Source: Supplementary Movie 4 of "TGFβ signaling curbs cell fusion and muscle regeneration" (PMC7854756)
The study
The authors grow primary myoblasts from satellite cells of adult mouse hindlimb muscle, change TGFβ signalling with added protein or inhibitors, and examine how the cells differentiate and form multinucleated myotubes.

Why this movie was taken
It is the treated half of a pair covering late differentiation; Supplementary Movie 3 shows untreated cells over the same period. Wild-type myoblasts were seeded at 10,000 cells/cm² and switched to differentiation medium with recombinant TGFβ1 protein (20 ng/ml in the methods). Filming began 36 h later and lasted 24 h, one image every 15 min with a 10× objective. It is a single brightfield field in greyscale, with no fluorescent marker, so nuclei and differentiation state are not labelled. The file has 167 frames but only about 97 distinct ones, which fits 24 h at 15 min; some frames are repeats. No clock is printed. Scale bar (white line, lower right) 400 µm.

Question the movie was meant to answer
How do TGFβ1-treated muscle cells behave during late differentiation, and what happens between neighbouring cells?

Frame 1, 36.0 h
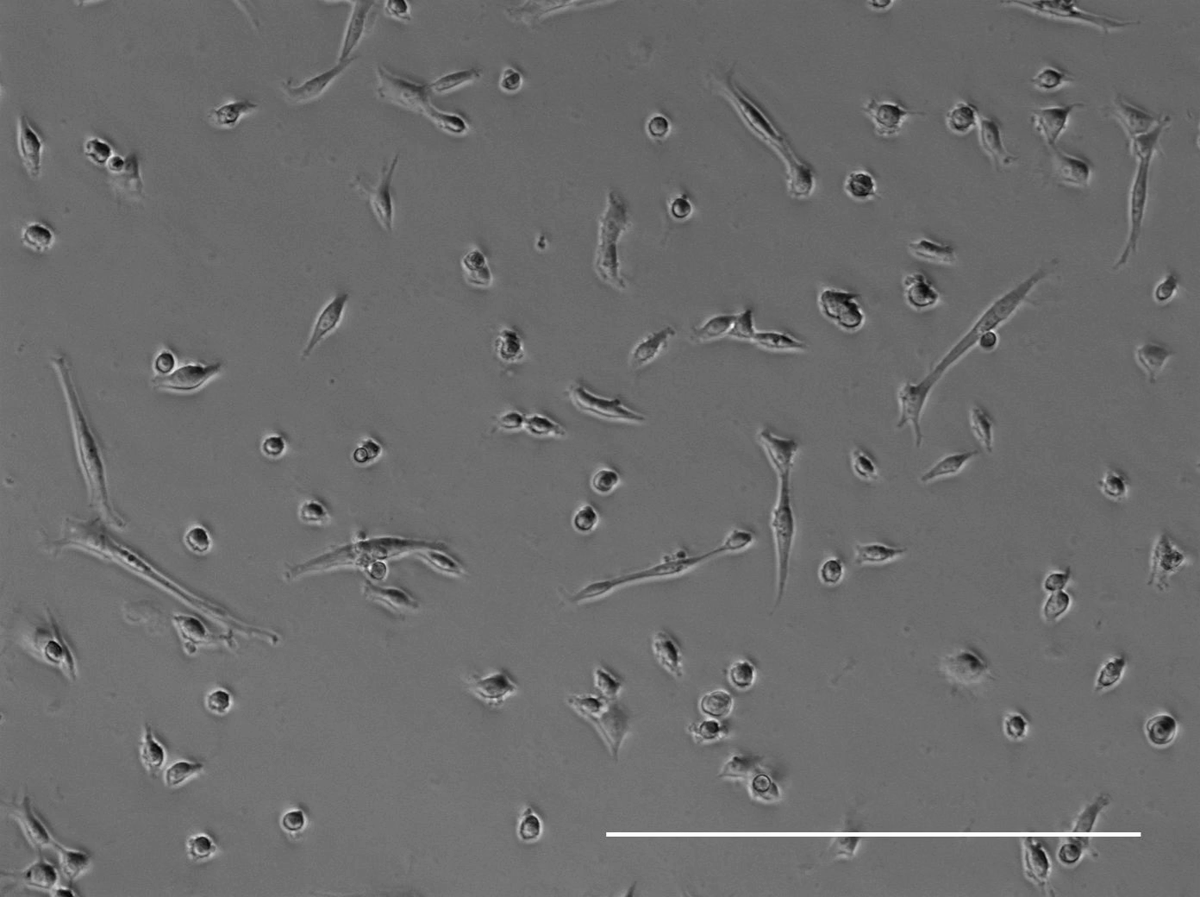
These are primary mouse myoblasts, the progeny of satellite cells, the stem cells that repair adult muscle. When growth factors are withdrawn, such cells normally leave the cell cycle, switch on myogenin and become elongated myocytes. These migrate, adhere and align, then merge their membranes through Myomaker and Myomerger, with help from actin remodelling, to build multinucleated myotubes. Added TGFβ1 signals through its receptors to SMAD2/3 and can also alter the cytoskeleton. It has long been known to restrain myogenesis, but a shortage of myotubes could reflect failed differentiation, poor motility or contact, or a block at fusion itself. Watching neighbours meet helps separate these possibilities.

After 36 h in differentiation medium with TGFβ1, the population is mixed and mostly unfused in appearance. Many cells are short spindles or compact, rounded bodies about 20 µm across; the rounded ones could be weakly attached, dividing or dying. A minority have stretched into bipolar cells of roughly 130–190 µm, so elongation is possible under TGFβ1. These are probably myocytes or small myotubes, but without a nuclear label I can't tell which. Several neighbours already touch, including two long cells meeting end to side and small cells lying against an elongated one. Contact is therefore available, though cells are sparse; whether it leads to fusion needs time.

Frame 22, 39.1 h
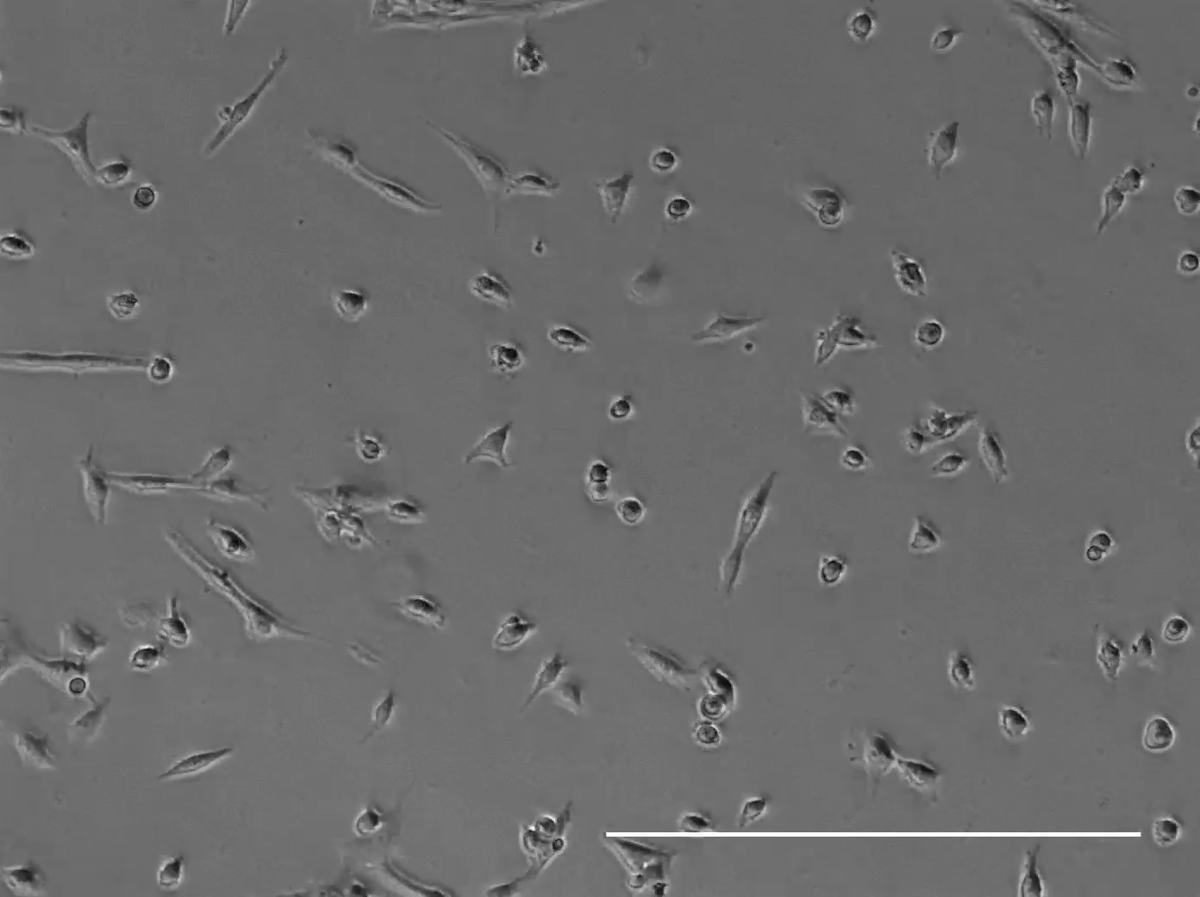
The TGFβ1-treated cells move actively and meet often, but the contacts I can follow tend to break up rather than end in fusion. The two long cells that met end to side near the left edge have parted by 36.6 h. The remaining long cell then carries smaller cells along its flank and at its upper end, and that end contact is lost between 38.0 and 38.6 h. As it detaches, the cell shortens from roughly 170–190 to about 130 µm, probably because actomyosin pulls in its ends as adhesion is lost. A central spindle likewise touches neighbours at both ends around 38.6 h and stands free at 39.1 h.

Poor motility or lack of encounters therefore looks less likely as the main limit. Either the cells are not fusion-competent or a step after contact fails; unlabelled images cannot separate these. One cluster beside the long cell stays together, but its members keep distinct outlines, so it looks like adhesion rather than merger.

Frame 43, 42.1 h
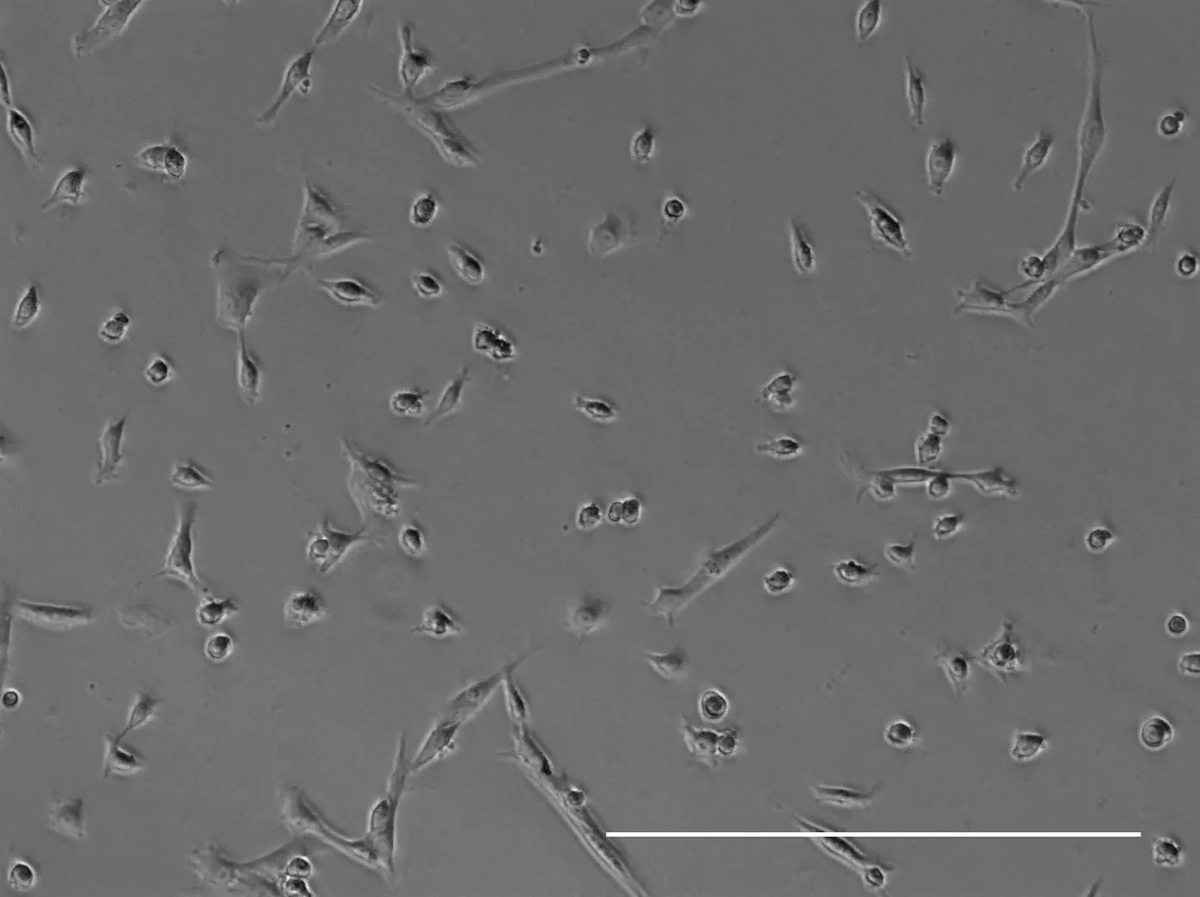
Contacts between the TGFβ1-treated cells still form and come apart, and two groupings that might have been early fusion now look like adhesion. The cluster noted earlier stretches into a chain by 40.1–40.7 h, then separates by 41.5–42.1 h into a broad granular cell and smaller neighbours. The long body below it shortens and thickens, shows two bodies end to end at 41.5 h, and by 41.8 h is two compact cells well apart, so it was closely apposed cells rather than a small myotube.

Elongation also looks reversible: the long cell at the left edge appears to shorten into a compact body by 41.1 h and re-spread as a flat polygon by 42.1 h, though its identity across these steps is only probable. This suggests remodelling of actin and adhesions, not a cell locked into myotube shape.

Elsewhere, long bodies and thin extensions of about 200 µm link neighbours near the top and bottom. Their joints mostly keep visible outlines, but without membrane or nuclear labels, isolated fusions can't be excluded.

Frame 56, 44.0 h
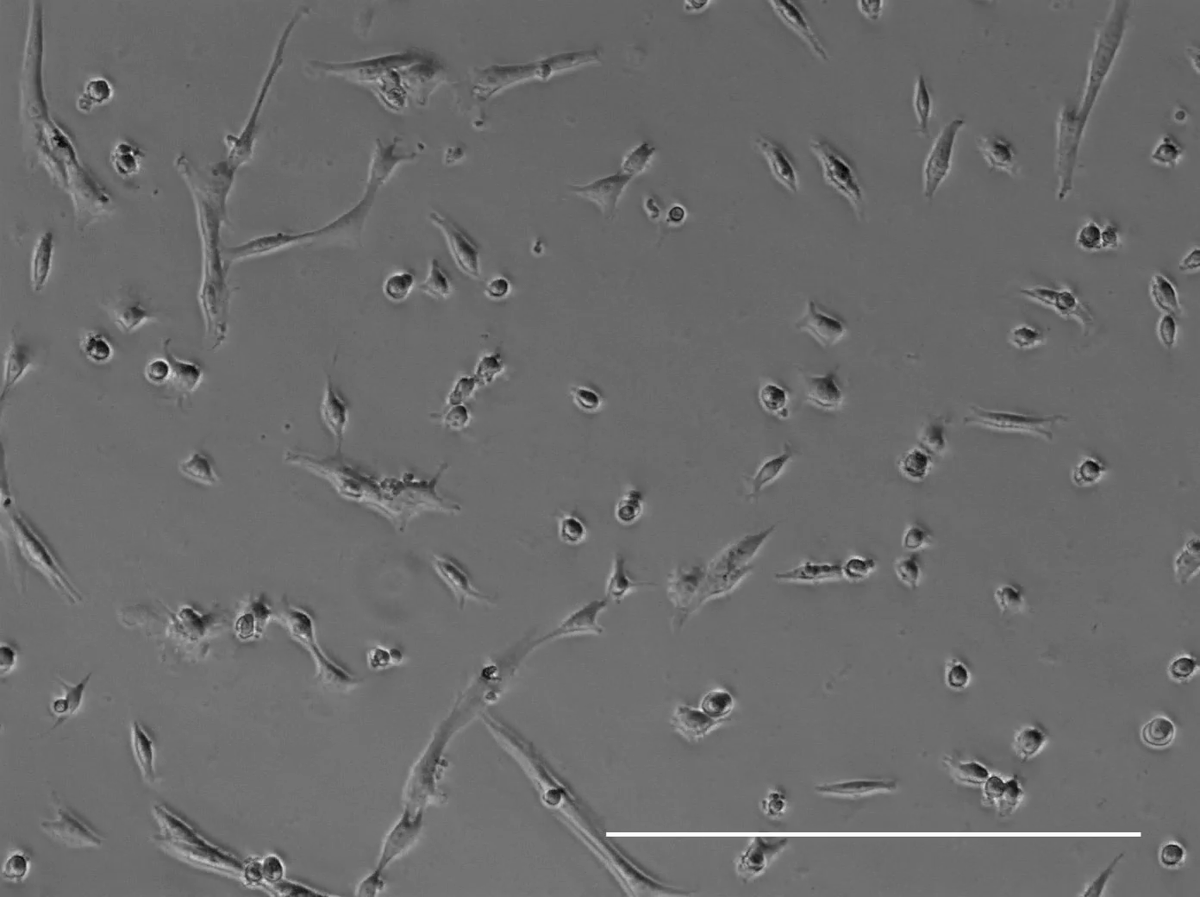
Most contacts between the TGFβ1-treated cells still turn over within an hour or two, so adhesion seems dynamic rather than a committed step toward fusion. The branched group in the upper right holds until 42.8 h, then is apart by 43.1 h and its long cell shortens. The bridge near the top also loses its partner between 42.8 and 43.1 h; its long body shortens from about 150 to 135 µm at once and to about 100 µm by 43.9 h, which fits actomyosin tension pulling in a freed end. The broad cell at upper left parts from its neighbour by 42.4 h, is touched again by 43.0 h, is free at 43.4 h and is re-contacted by 43.7 h: repeated encounters without visible merger.

A small spindle becomes flush with that broad cell's lower end by 42.8 h, which could suggest fusion, but a distinct spindle sits at that end again at 43.1 h and on its side at 43.3 h, so it was probably tight alignment. The long body near the bottom largely keeps its shape and remains the exception. Nearby, cells link into a chain of about 300 µm with uneven, cell-like bulges, so it is probably still several cells.

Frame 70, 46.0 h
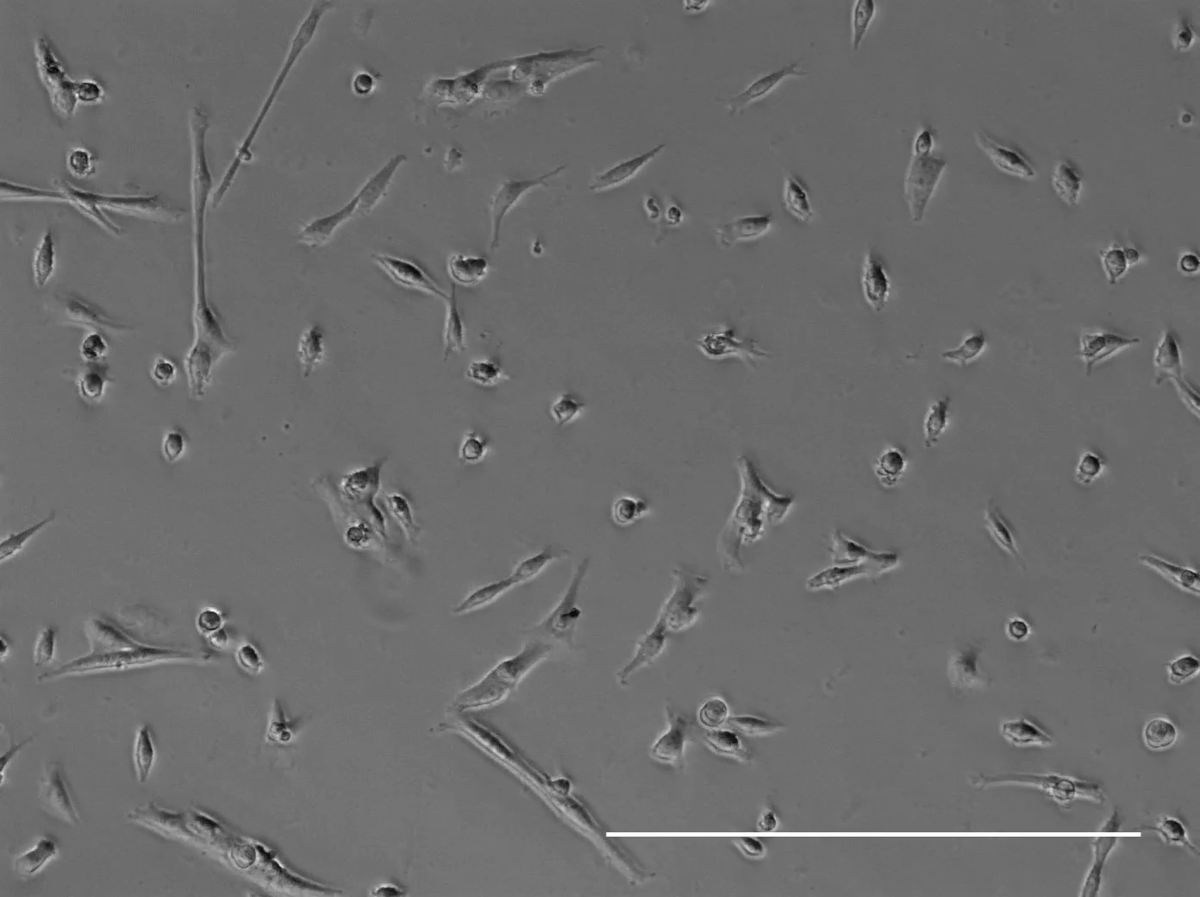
Detachment continues to reverse the larger assemblies in TGFβ1. The long chain, already called probably several cells, loses its lower cell by 44.3 h, briefly reaches the cells beyond its upper end, then retracts by 45.0 h. Its remainder now shows distinct bodies, supporting adhesion rather than a myotube. The branched group at upper left also dissolves: its thin upper arm frees by 45.3 h and its side branch by 45.7 h, the latter shortening to about 100 µm. The remaining long body stretches from roughly 145 to 215 µm, so contact loss does not always end in rounding; traction by its ends, or cells sliding along one another, could explain this.

Two cells near the top join by 44.3 h and stay together, but later become a lumpy, shorter group with internal outlines, so fusion is unproven. The long body near the bottom shortens by 45.0 h, then re-extends to about 190 µm. It remains a possible small myotube, though not as fixed in shape as I suggested.

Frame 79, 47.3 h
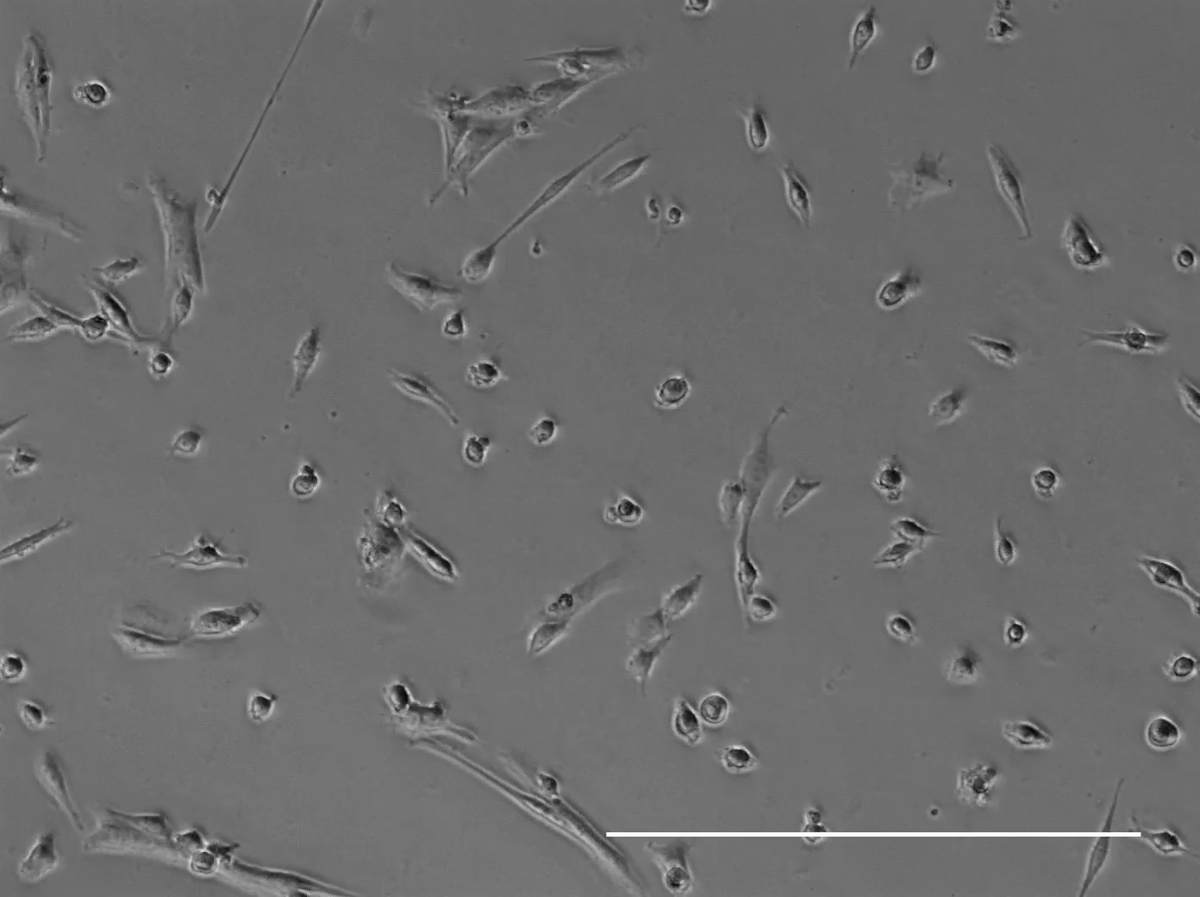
Two long bodies in TGFβ1 again prove changeable, which favours side-by-side or end-to-end adhesion over stable fusion. The tall body at upper left, about 215 µm at 46.0 h, shortens and broadens by 46.8 h. By 47.3 h it is a flat cell about 100 µm long with a distinct spindle at its lower end, so its earlier stretching was probably partly cells sliding along each other. The long cell at lower left also contracts by 46.5 h and pulls apart from its neighbours by 46.8 h.

Cells can still elongate: a spindle near the upper centre stretches from about 80 to 115 µm by 46.3 h on its own, probably through cytoskeletal remodelling and traction. Its tip reaches a separate round cell by 46.6–46.8 h, and by 47.1 h the two look continuous, a body with a thin process about 170 µm long by 47.3 h. That makes it a fusion candidate, though a tightly seated contact would look the same.

New contacts replace lost ones. A spindle joins the top group by 47.1 h, but internal outlines remain. The long body near the bottom loses the cells linked to its upper end between 47.1 and 47.3 h, yet persists at over 200 µm. Its lengthwise lines could mean two aligned cells, so fusion remains unproven.

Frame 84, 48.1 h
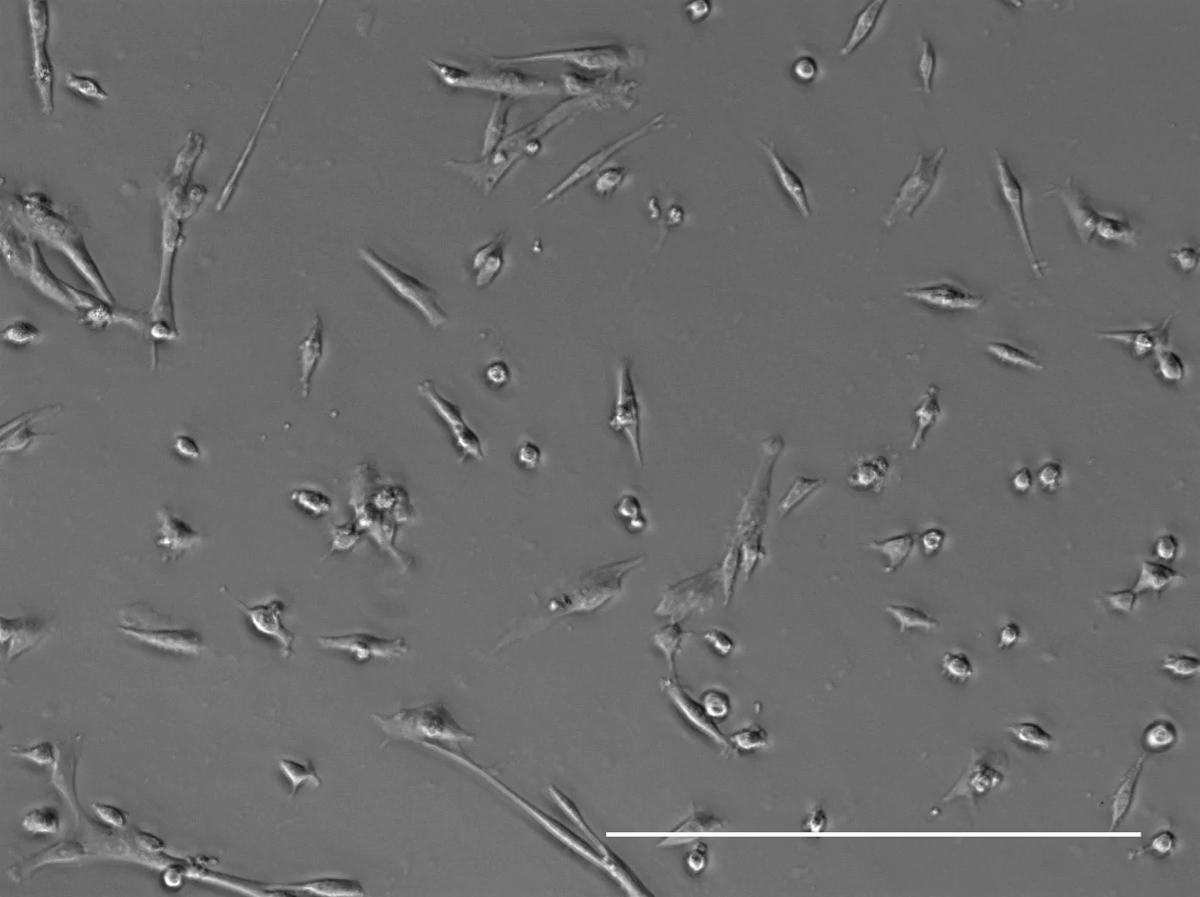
The TGFβ1-treated cells now assemble as well as separate, but the new groups still look like adhesion. At upper left, the flat cell and its spindle narrow through parallel strands into a column of about 180 µm by 48.1 h. A round cell at its base still joins it to the neighbouring chain, whose arms thicken. Near the centre, the long body shortens and widens as cells below link up between 47.8 and 48.1 h; their outlines remain distinct.

Separation continues: the lower-left pair parts by 47.5 h. The spindle that docked on a round cell holds that smooth-looking joint until 47.8 h, then by 48.1 h it is a separate spindle of about 110 µm beside a compact cell. A seamless outline in brightfield is therefore weak evidence for fusion.

The best fusion candidate is the long body near the bottom, now apparently continuous with the broad cell at its upper end. It narrows partly because a slim cell lying along its flank peels away at one end between 47.8 and 48.1 h, so some of its width was apposed cells. Focus also shifts at 48.1 h and alters the visibility of boundaries.

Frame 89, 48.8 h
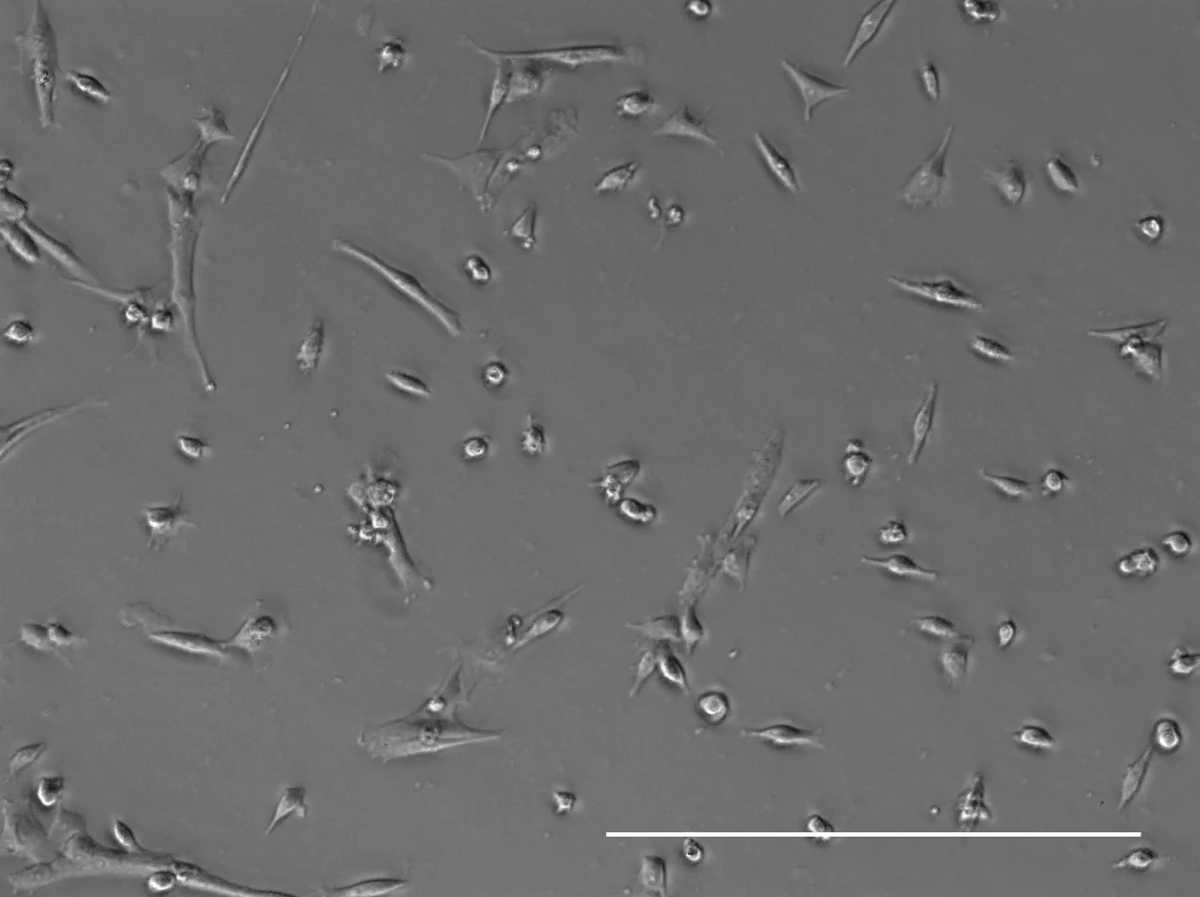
The strongest fusion candidate in TGFβ1 does not persist. By 48.4 h the long body near the bottom has shed the slim cell along its flank, which stays behind as a compact cell, and it tapers at both ends like a single spindle, meeting the broad cell only at its tip. By 48.5 h it is gone from view, leaving the broad cell with parallel bands and then, by 48.8 h, a flat shape about 105 µm long. Most simply, the tip contact failed and the body recoiled out of the field; alternatively its hidden far end released and it retracted into the broad cell. Both fit contraction after lost adhesion, but only the second would allow the two to be fused, so I can't exclude that.

Other groups also come apart: the top cluster loses members, and the lower-left chain loses its end spindle by 48.5 h. An isolated spindle left of centre lengthens from about 85 to 115 µm, so single cells can still elongate. Left of the broad cell, a spindle meets a compact neighbour by 48.5 h and a neck joins them by 48.8 h, though both bodies remain distinct; this is contact, not demonstrated fusion.

